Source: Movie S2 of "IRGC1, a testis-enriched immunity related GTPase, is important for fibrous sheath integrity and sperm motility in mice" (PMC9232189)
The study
Irgc1 belongs to the immunity-related GTPase family, but earlier work found that it is expressed in the testis and is not induced by interferon; its function was unknown. The authors delete its whole open reading frame in mice with CRISPR/Cas9 and examine male fertility and spermatozoa.

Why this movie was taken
It is part of the basic description of sperm from knockout males; a companion movie shows sperm from a heterozygous control male. Spermatozoa from the cauda epididymis of an Irgc1 KO male were incubated for 10 min in TYH, a capacitation medium, and filmed on an Olympus BX-53 microscope with a high-speed camera. Single panel, labelled "Irgc1 KO"; greyscale transmitted-light image, no fluorescent marker described, sperm dark on a light background. Recorded at 50 frames per second and played at 25 (half speed); the file contains many repeated frames. No clock or scale bar is visible in the frames supplied.

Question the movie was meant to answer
How do spermatozoa lacking Irgc1 look and move, if they move, after 10 min in this medium?

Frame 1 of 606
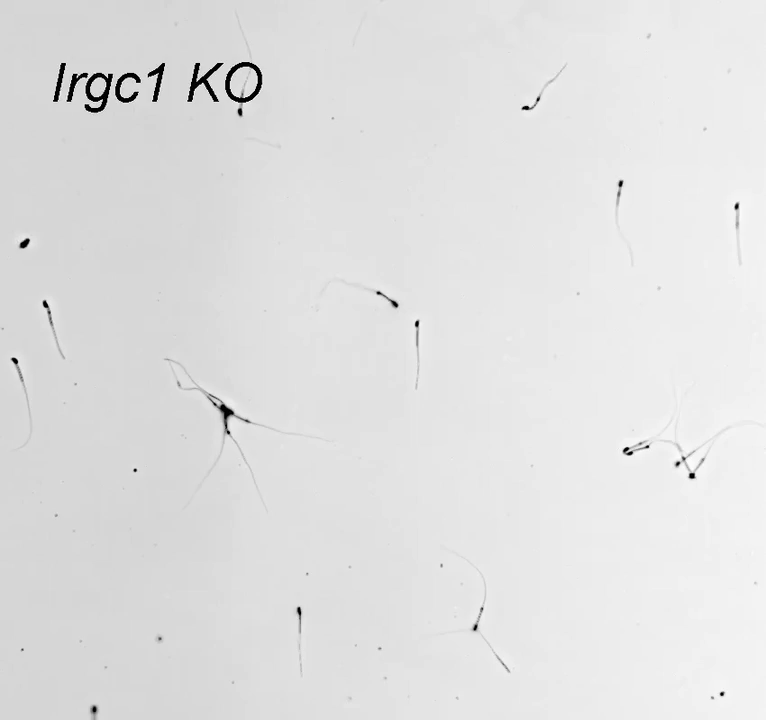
These are mature mouse sperm, each a compact head carrying the paternal genome and a flagellum that drives it. Behind the head, mitochondria wrap the midpiece; the longer principal piece carries the fibrous sheath, and dynein motors along the axoneme slide microtubules to bend both. In normal sperm, bicarbonate and calcium in a medium like TYH raise cAMP and PKA activity and start vigorous beating within minutes, whereas full hyperactivation usually takes longer. The movie asks whether sperm made without Irgc1 have a normal form and can beat and swim.

At this moment most knockout cells have a head and a flagellum, so loss of the gene has not abolished tail formation. Several lie apart with nearly straight tails, others hold a curve, and some are joined at their heads in small clusters with tails splayed outward. The central cell has a dark node behind its head, at the end of a thick segment; this could be a retained cytoplasmic droplet or a bend near the midpiece–principal piece junction. Some tails look short or missing, but they may simply leave the focal plane. One frame cannot separate a stationary flagellum from one caught mid-beat, so motility remains open.

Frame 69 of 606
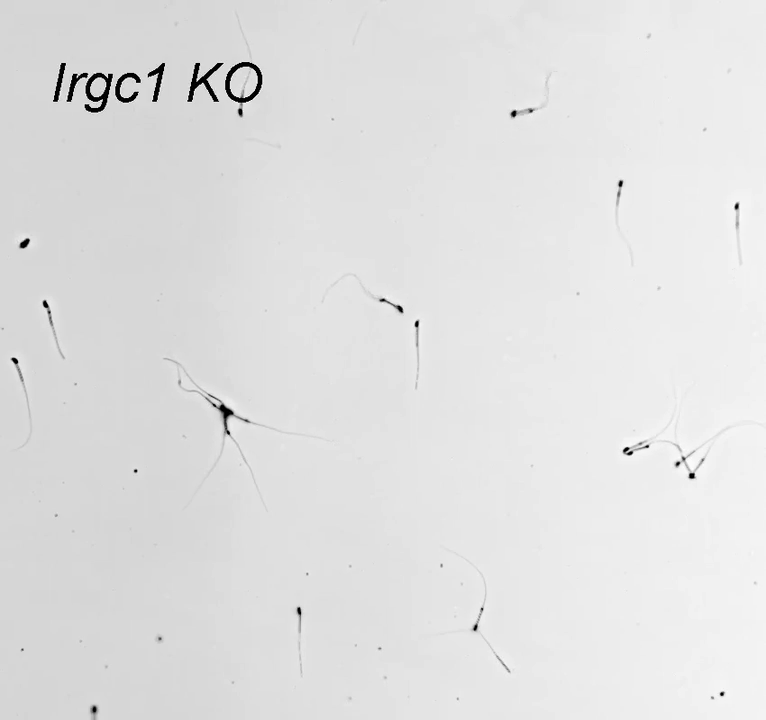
Two separate knockout sperm are beating, so their axonemes can still generate repeated, reversing bends without Irgc1. The central cell first holds one smooth arc, then alternates between arc and S-shape, with a counter-bend just behind the node that swings the head from side to side. This is what is expected when dynein activity switches between opposite sides of the axoneme. Its segment between head and node, the midpiece, stays straight throughout and pivots as one piece. The second motile cell's midpiece does bend, bowing to either side. Both heads advance by less than one head-to-node length, so propulsion is poor.

The other separate sperm hold the same shapes. A tethered head alone would leave the tail free to beat, so these cells are probably quiescent, dead or stuck along their length; whether the knockout causes this needs the control. The clusters are not wholly still: one flagellum in the large cluster draws away from its neighbour early on, and a midpiece in the cluster with paired heads twitches briefly, which suggests weak motor activity.

The central cell's node keeps its distance from the head as the bend reverses, and the second motile cell has a similar one, favouring a retained cytoplasmic droplet over a fold.

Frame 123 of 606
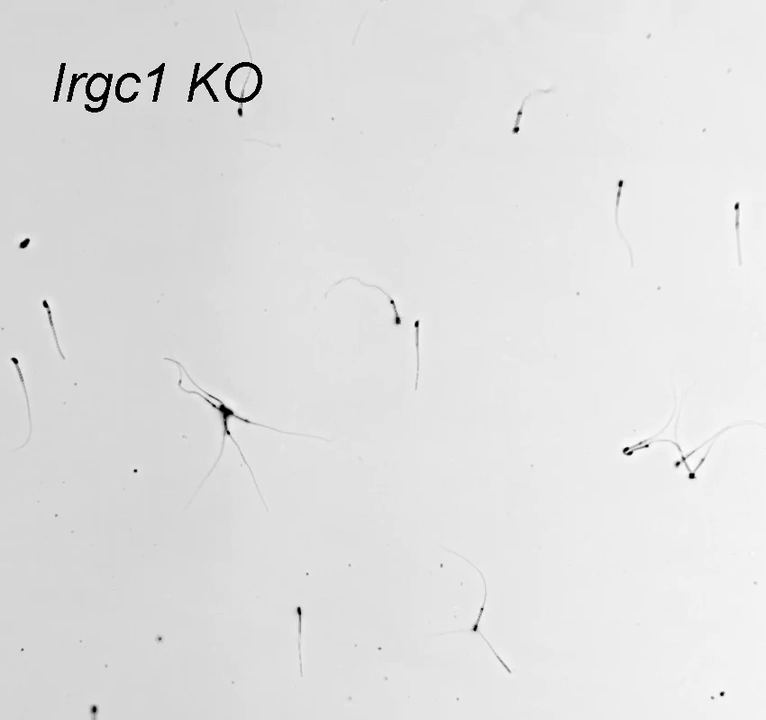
The two beating knockout sperm keep cycling, so their dyneins still have ATP to work with, but the beat gains them little ground. The central cell swings between S-shape and arc about six times, in quick and uneven succession, and ends in an arc. Its node advances by about half a head-to-node length. Curvature reverses mainly just behind the node while the midpiece stays straight. Further back the flagellum keeps an arch of constant sense, whose crest shifts slightly tailward as the S relaxes. A bend that barely travels gives little net thrust; a stiff or weakly driven flagellum could explain this.

The second motile cell starts bent to one side, with its principal piece turning sharply behind the node. It then straightens, curls its midpiece into a hook more than once and swings it over to the opposite bend. Its head moves by roughly one midpiece length, part of which is the swing. Its dark node keeps its place behind the head through the hooks, again favouring a droplet.

The remaining separate sperm show no beating. In the cluster with paired heads, a midpiece again twitches slightly.

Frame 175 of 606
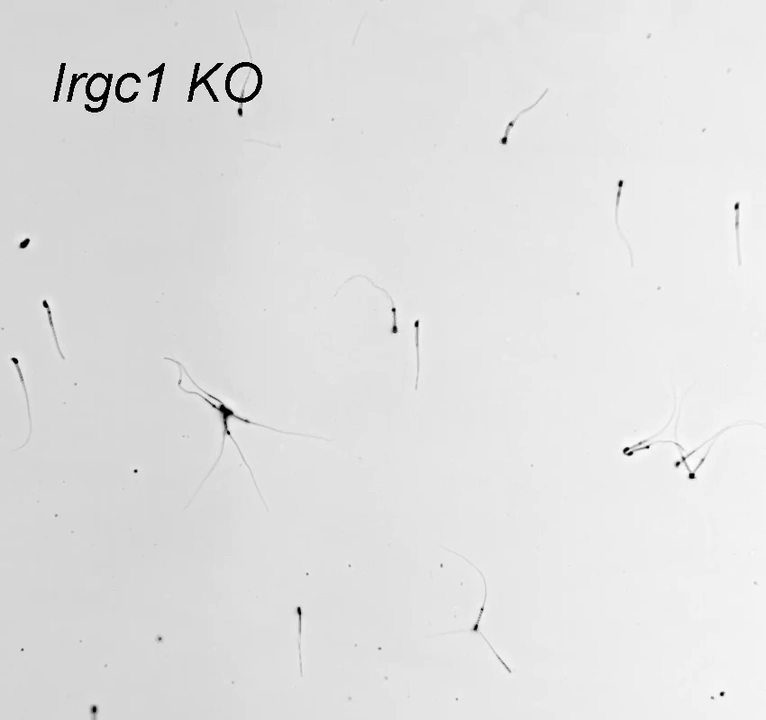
The central knockout sperm is making slow net headway, so its beat gives weak propulsion rather than none. It holds an arc, tips briefly into a counter-bend, holds a deeper arc for longer, and then swings more often before ending in an arc. Its head advances by about half the head-to-node distance and its tail tip slides along behind, which argues against firm tail adhesion. The unequal dwell on the arc side suggests that switching back to the opposing dyneins is delayed. The arch in its principal piece is carried along with the cell, with only modest reshaping; a bend that hardly travels along the flagellum pushes little fluid backward.

The second motile sperm swings its midpiece to either side, passing through nearly straight shapes, and advances by almost one head-to-node length. Its midpiece itself bows in both directions, unlike the central cell's, which stays straight.

The other separate sperm show no beating, while the cluster with paired heads still twitches at one midpiece.

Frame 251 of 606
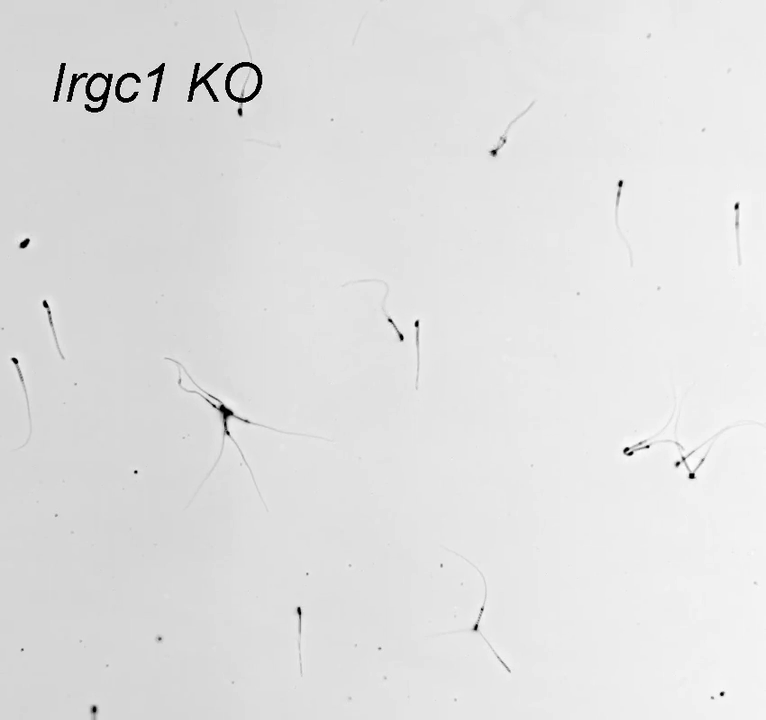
Both beating knockout sperm keep working, and their axonemes differ in how far bending reaches. In the second motile cell, the head and midpiece swing rapidly from side to side, and the principal piece repeatedly kinks sharply before straightening. Its bending therefore extends beyond the midpiece, although these views cannot show whether each bend travelled down from it. The cell gains about one head-to-node length. Its doubled midpiece outline is probably two positions blended in one frame, not a split axoneme.

The central sperm alternates between arc and S-shape five or six times, always bending behind a straight midpiece. In the later S-shapes its counter-bend sharpens while the far tail flattens, and it ends the interval holding this shape. The main arch never reverses. Its node advances by about half a head-to-node length, so a strongly one-sided, weakly propulsive beat persists.

The adjacent sperm stays put and rigid beside it. Like the other separate cells that show no beating or drift, it is probably stuck to the glass, which alone does not explain its still tail. The cluster with paired heads keeps twitching at one midpiece without going anywhere.

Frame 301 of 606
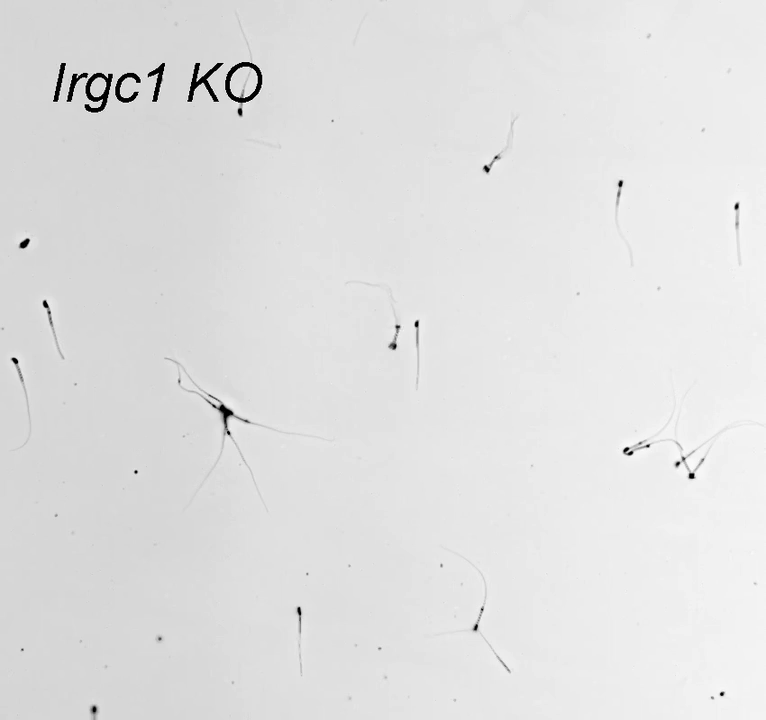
The central knockout sperm can start and reverse its proximal bend, but unevenly: it holds the S-shape early on while the second motile cell keeps moving, then releases into an arc, swings back toward the counter-bend twice and ends with its head tilted as in the arc. The bending lies behind the node, for the midpiece stays straight, and the arch in the principal piece keeps the same sense throughout. The pause probably reflects delayed switching between opposing sets of dyneins; a general loss of ATP would be a poorer explanation, since bending resumes. The node shifts forward by about half a head-to-node length, partly from the swing, so progress remains slight.

The second cell gains roughly one such length. Its midpiece bows to both sides, it passes through a nearly straight shape, and its principal piece bends to either side of line with the midpiece, supporting distal bending that accompanies the proximal beat.

The separate still sperm remain rigid. In the cluster with paired heads, one midpiece twitches briefly. The faint tail ends there look sharper at the close only because the whole picture is refreshed, so I would not read splaying into them.

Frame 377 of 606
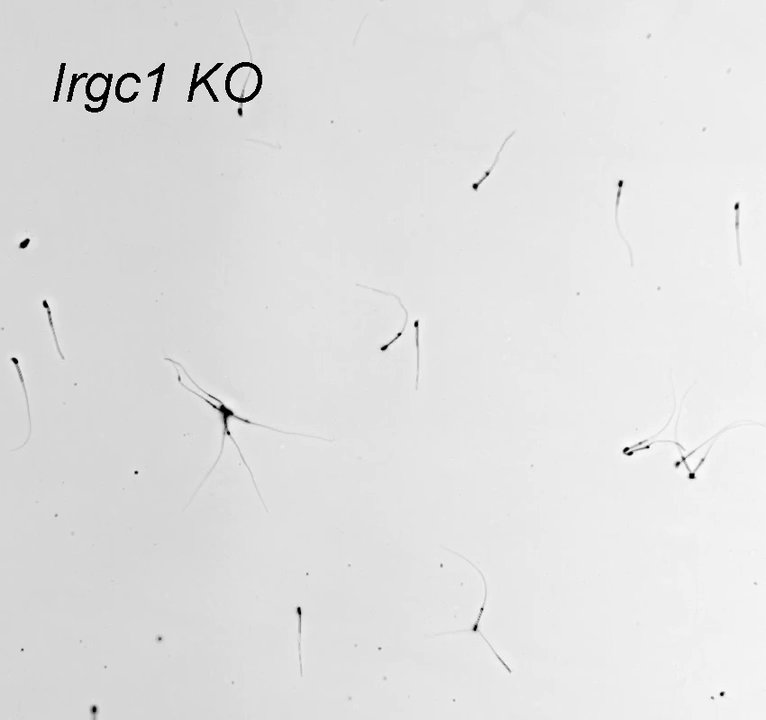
The central knockout sperm ends this interval bent to one side, after first using both bending directions. It makes several swings and forms a full S-shaped counter-bend partway through, then leans into its deepest arc so far and largely holds it. Dyneins driving the opposite bend therefore still work, and the long hold points to delayed switching rather than their absence. Its midpiece stays straight as the curve forms behind the node. The node advances by about 0.4 of a head-to-node length and the tail tip slides after it. Hyperactivated sperm also beat asymmetrically, but with vigorous bends not seen here.

The second motile cell's axoneme reverses readily, about eight times to each side, while its principal piece flexes only mildly. It gains slightly more than one head-to-node length, so sustained reversals here accompany better, though still slow, progress.

In the large cluster, one flagellum swings against its neighbour and kinks early in the interval, then flutters and straightens. No swimmer is near enough to push it, so it is probably beating feebly. The separate still sperm remain rigid.

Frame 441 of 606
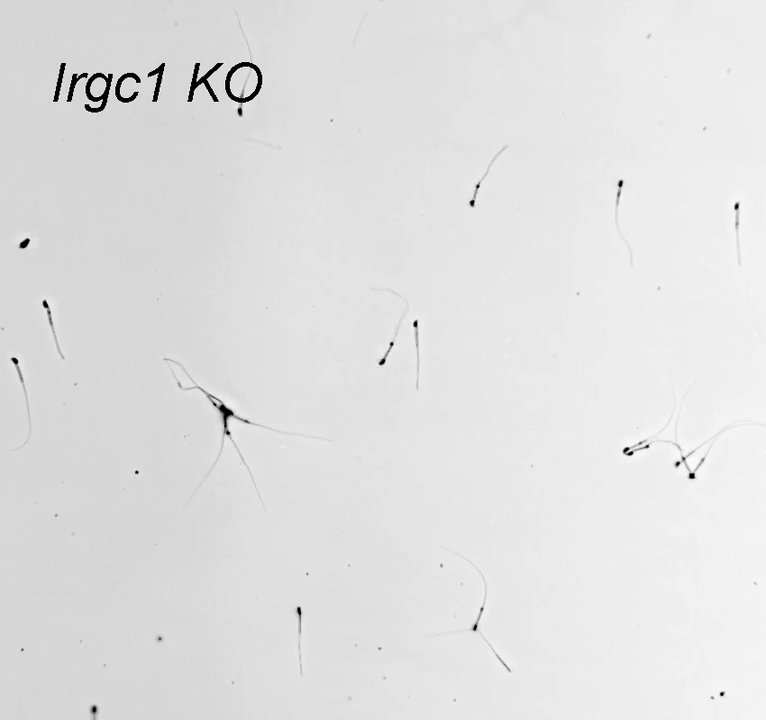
A clustered knockout sperm bends clearly again, so motor activity extends beyond the two separate swimmers. The flagellum that had straightened swings back against its neighbour partway through the interval, leaving a sharp kink further back, and keeps that shape. Its dyneins are probably working weakly; the joined heads go nowhere.

The central sperm eases, returns to a deep arc and holds it for a long stretch, then releases and re-forms it before ending nearly straight behind the node. Each time the arc releases, the curve just behind the node fades and the arch lies further back, sharper but of the same sense. Bends therefore do shift tailward, at least partway, as one phase of the beat, although none reverses the arch. The midpiece stays straight, and the node advances by about 0.6 of a head-to-node length, with the tail tip following.

The second swimmer keeps swinging its midpiece and gains about one such length, so its beating is sustained but still slow to propel it. The separate still sperm remain rigid, but the one beside the central cell is tilted slightly toward it as the central tail passes, probably by contact or by fluid drag.

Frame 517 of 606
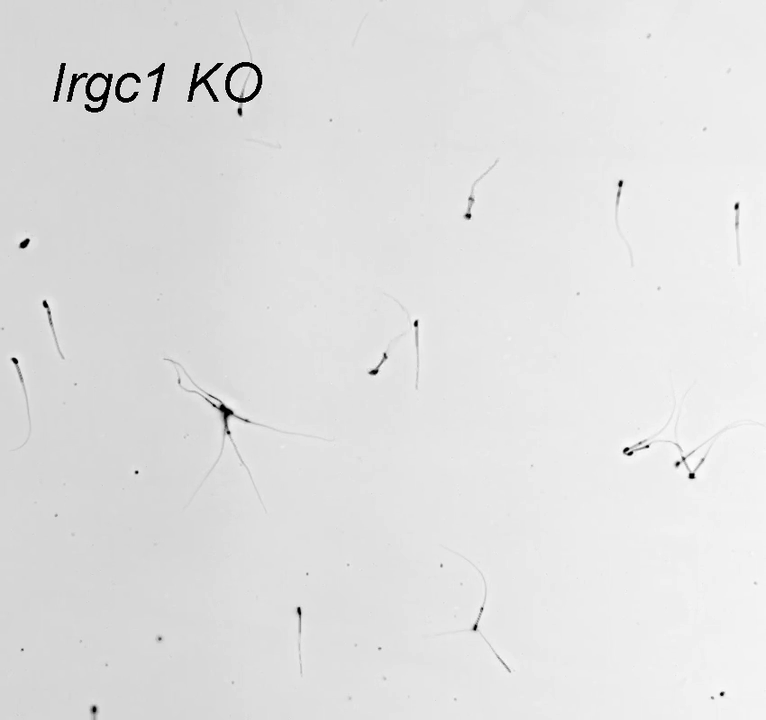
The central knockout sperm beats faster and uses both bending directions. It swings about seven times between an arc and a straighter or counter-bent shape, holds one deep arc late on, and ends with a counter-bend just behind the node. Dyneins on both sides therefore engage here, though switching remains uneven. The midpiece stays straight and the arch further back never reverses. The node advances by about 0.7 of a head-to-node length.

The second swimmer holds its midpiece bent to one side for part of the interval, otherwise swings it back and forth, shows counter-bends in its principal piece, and gains slightly less than one such length. Reliable reversal alone does not make it swim fast.

In the large cluster, the flagellum that had swung and kinked moves back toward its earlier position early on, then stays there. A movement that reverses favours weak motor activity, although elastic recoil after release from the glass is possible. The separate still sperm remain rigid. The central sperm's arch now lies against the head of its still neighbour, and that head sits slightly out of its original place, so the two cells are probably touching.

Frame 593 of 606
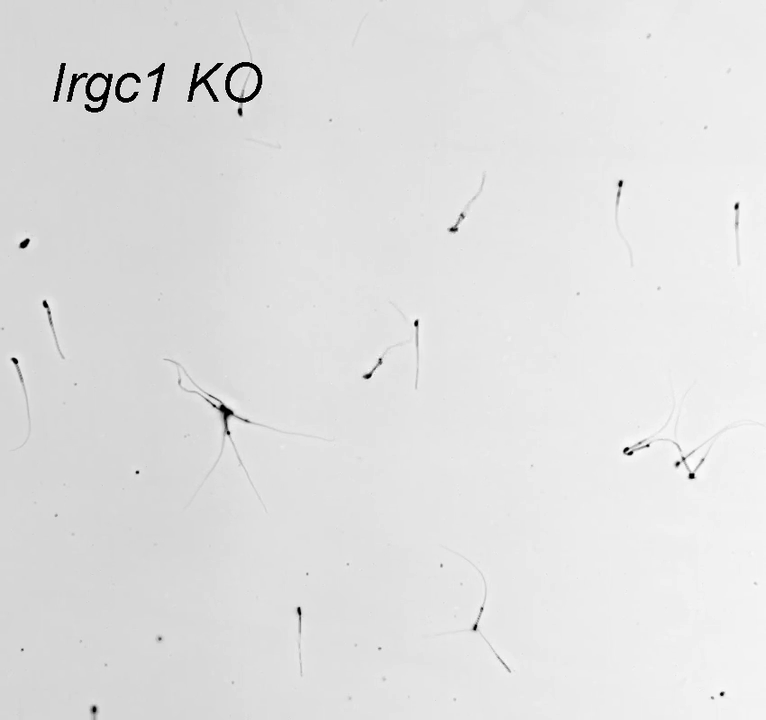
The central knockout sperm swings about seven times between counter-bend and arc, so its axoneme can still switch bending direction near the head late in the movie. It holds the counter-bend for a stretch early on, then alternates quickly, reaching a deep arc twice before the counter-bend returns. Its midpiece stays straight and the arch further back keeps its sense. The node advances only about 0.4 of a head-to-node length, so slow progress here goes with a one-sided beat rather than with too few strokes.

The second swimmer bows its midpiece to both sides repeatedly and gains about one such length. Both nodes stay in place, so if they are cytoplasmic droplets, neither has been shed.

Another flagellum in the large cluster, one that had a shallow bend near its middle, straightens over this interval; it could be sliding driven by dynein or slow release from the glass. A midpiece in the cluster with paired heads twitches again, and the separate still sperm stay rigid. In this field, loss of Irgc1 is compatible with beating, but only a minority swim, and slowly; attributing that to the gene needs the heterozygous control.

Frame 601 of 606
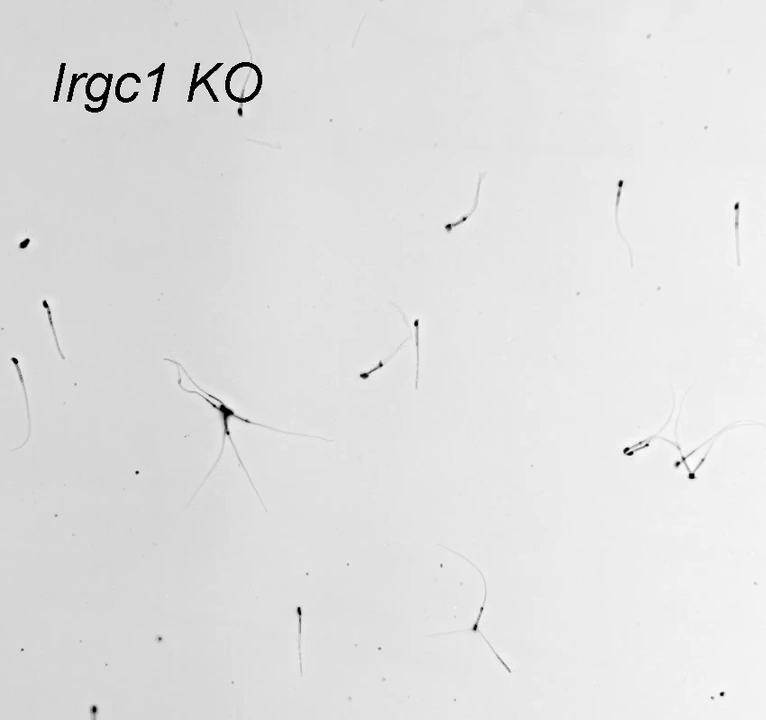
Both beating knockout sperm change shape quickly with almost no progress. In the central cell, the counter-bend behind the node gives way to a brief deep arc, which then eases, so the midpiece and proximal principal piece nearly line up with the head tipped over. Bending is now concentrated in the arch further back, which keeps its usual sense. Dynein activity has probably shifted away from the side that held the counter-bend, but the node moves by only about a fifth of a head-to-node length, partly from the swing.

The second swimmer first bows its midpiece to one side, then sweeps through to the other, a swing of about 50 degrees, and its principal piece now curves away just behind the node. This is a full reversal rather than the release of a single bend, yet the node shifts by only about a quarter of a head-to-node length.

The separate still sperm remain rigid, and the clusters show only faint differences at the tail ends, too slight to count as beating. Beating is preserved in these two cells but translates weakly into swimming.

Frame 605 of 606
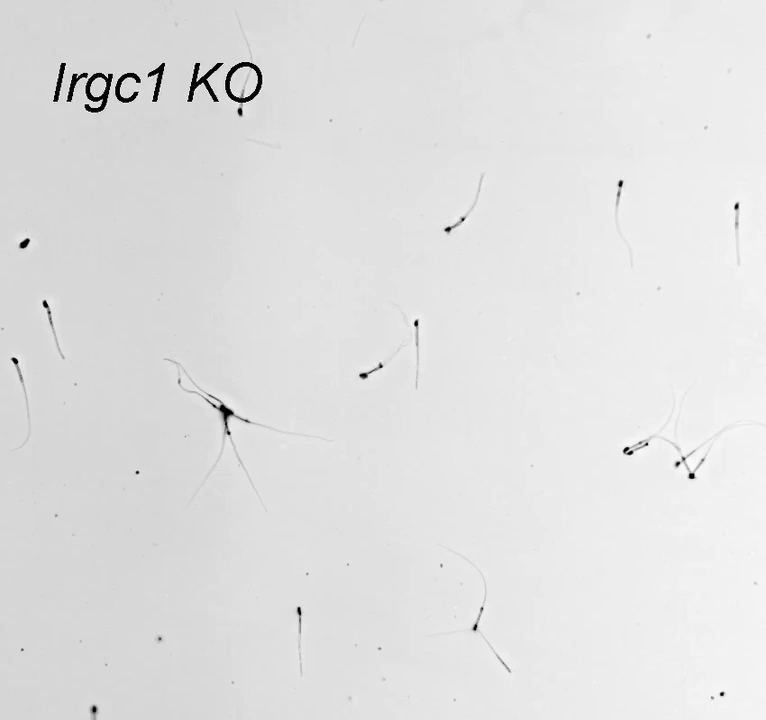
The second knockout sperm swings its midpiece out and back within this short interval. It tips by about 30 degrees toward line with the tail, bowing as it goes, then returns most of the way, while the curve behind the node softens into a smoother arc along the principal piece. Ends that look alike therefore hide a rapid swing, which fits dynein activity switching sides repeatedly; a bend passing tailward would smooth the principal piece in the same way. The node barely shifts, so even this quick movement adds almost no propulsion.

The central sperm makes a smaller swing of about 15 degrees and back, with its midpiece still straight and the arch further back keeping its sense. The arch's outline looks doubled, probably from blended frames, so I would not read a new distal bend into it.

The separate still sperm do not move, and the clusters show no clear beating. The interval leaves the earlier picture intact: a few knockout axonemes work, some of them quickly, with weak thrust.

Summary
A mouse sperm swims when dyneins on opposite sides of the axoneme take turns sliding its microtubules, so that bends form near the head and travel down the flagellum. I give frame numbers because true times are uncertain.

Of about ten separate knockout sperm, two beat throughout, each making about 45 side-to-side swings. If the file spans about 10 s of real time, as the pattern of repeated frames suggests, that is at least four to five per second. The central cell alternated between S-shapes and arcs, pausing in either (S near 243–263 and 529–541, arc near 141–155 and 387–413). Its midpiece never bent and the arch in its principal piece never reversed. Its node moved about four head-to-node lengths over the movie, along a curve. The second swimmer bowed its midpiece to both sides, flexed its principal piece and gained about eight such lengths on a straighter course.

The other separate sperm stayed rigid. In the large cluster, one flagellum shifted early (frames 1–35), swung and kinked twice (from 303 and from 405) and relaxed each time; another straightened late (541–595). A midpiece in the cluster with paired heads twitched through the movie.

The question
Knockout sperm have recognisable heads and flagella, but only a minority move, and they swim slowly. Frames 1, 175, 377, 517 and 605 show the two swimmers changing place while the separate still sperm keep their shapes. Some sperm are joined at their heads, and some tails look short, although focus could hide their ends.

The companion movie of a heterozygous male looks very different. Most of roughly two dozen sperm swim, many bend their midpieces into deep hooks, and typical swimmers cover about three to six head-to-node lengths in 50 frames, against about 0.3–0.5 for the central knockout cell and 0.5–1 for the second. This supports a motility defect with Irgc1 loss. It remains one field from each genotype, the still cells may be dead or stuck, and more males are needed. No scale bar is given.

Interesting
1. The central sperm's midpiece stayed straight in every frame, while its principal piece bent; the second swimmer's midpiece bowed freely. In other work, Spata33 and sperm calcineurin knockouts have inflexible midpieces and slower swimming after 10 min in TYH (PMC8536318). A stiff midpiece may explain this one cell's weak thrust, but two swimmers that differ cannot define the knockout. Waveform tracing of many motile sperm from both genotypes would test it.

2. The central sperm turns the way its principal-piece arch already curves. In normal mouse sperm that do not roll, an asymmetrical waveform gives circular paths (PMC4354980), so one-sided bending may steer it. From about frame 499 its arch also lies against the still neighbour's head, which had tilted slightly toward it by 441 while other still heads stayed put. Contact is therefore likely and may add a pivot, though the turn began earlier. Sparser sperm and focal stacks would separate the two.

3. Both swimmers keep a dark node behind the midpiece, and similar nodes appear in clusters. Mature cauda sperm usually keep little residual cytoplasm, and Odf4-null sperm, which retain a large droplet there, have a motionless midpiece and a motile principal piece (PMC9941515). Droplets are likely here, but at least one control sperm shows a similar bead and the second swimmer has a node with a flexible midpiece, so any link to the knockout is open. Electron microscopy and droplet counts in both genotypes would test it.

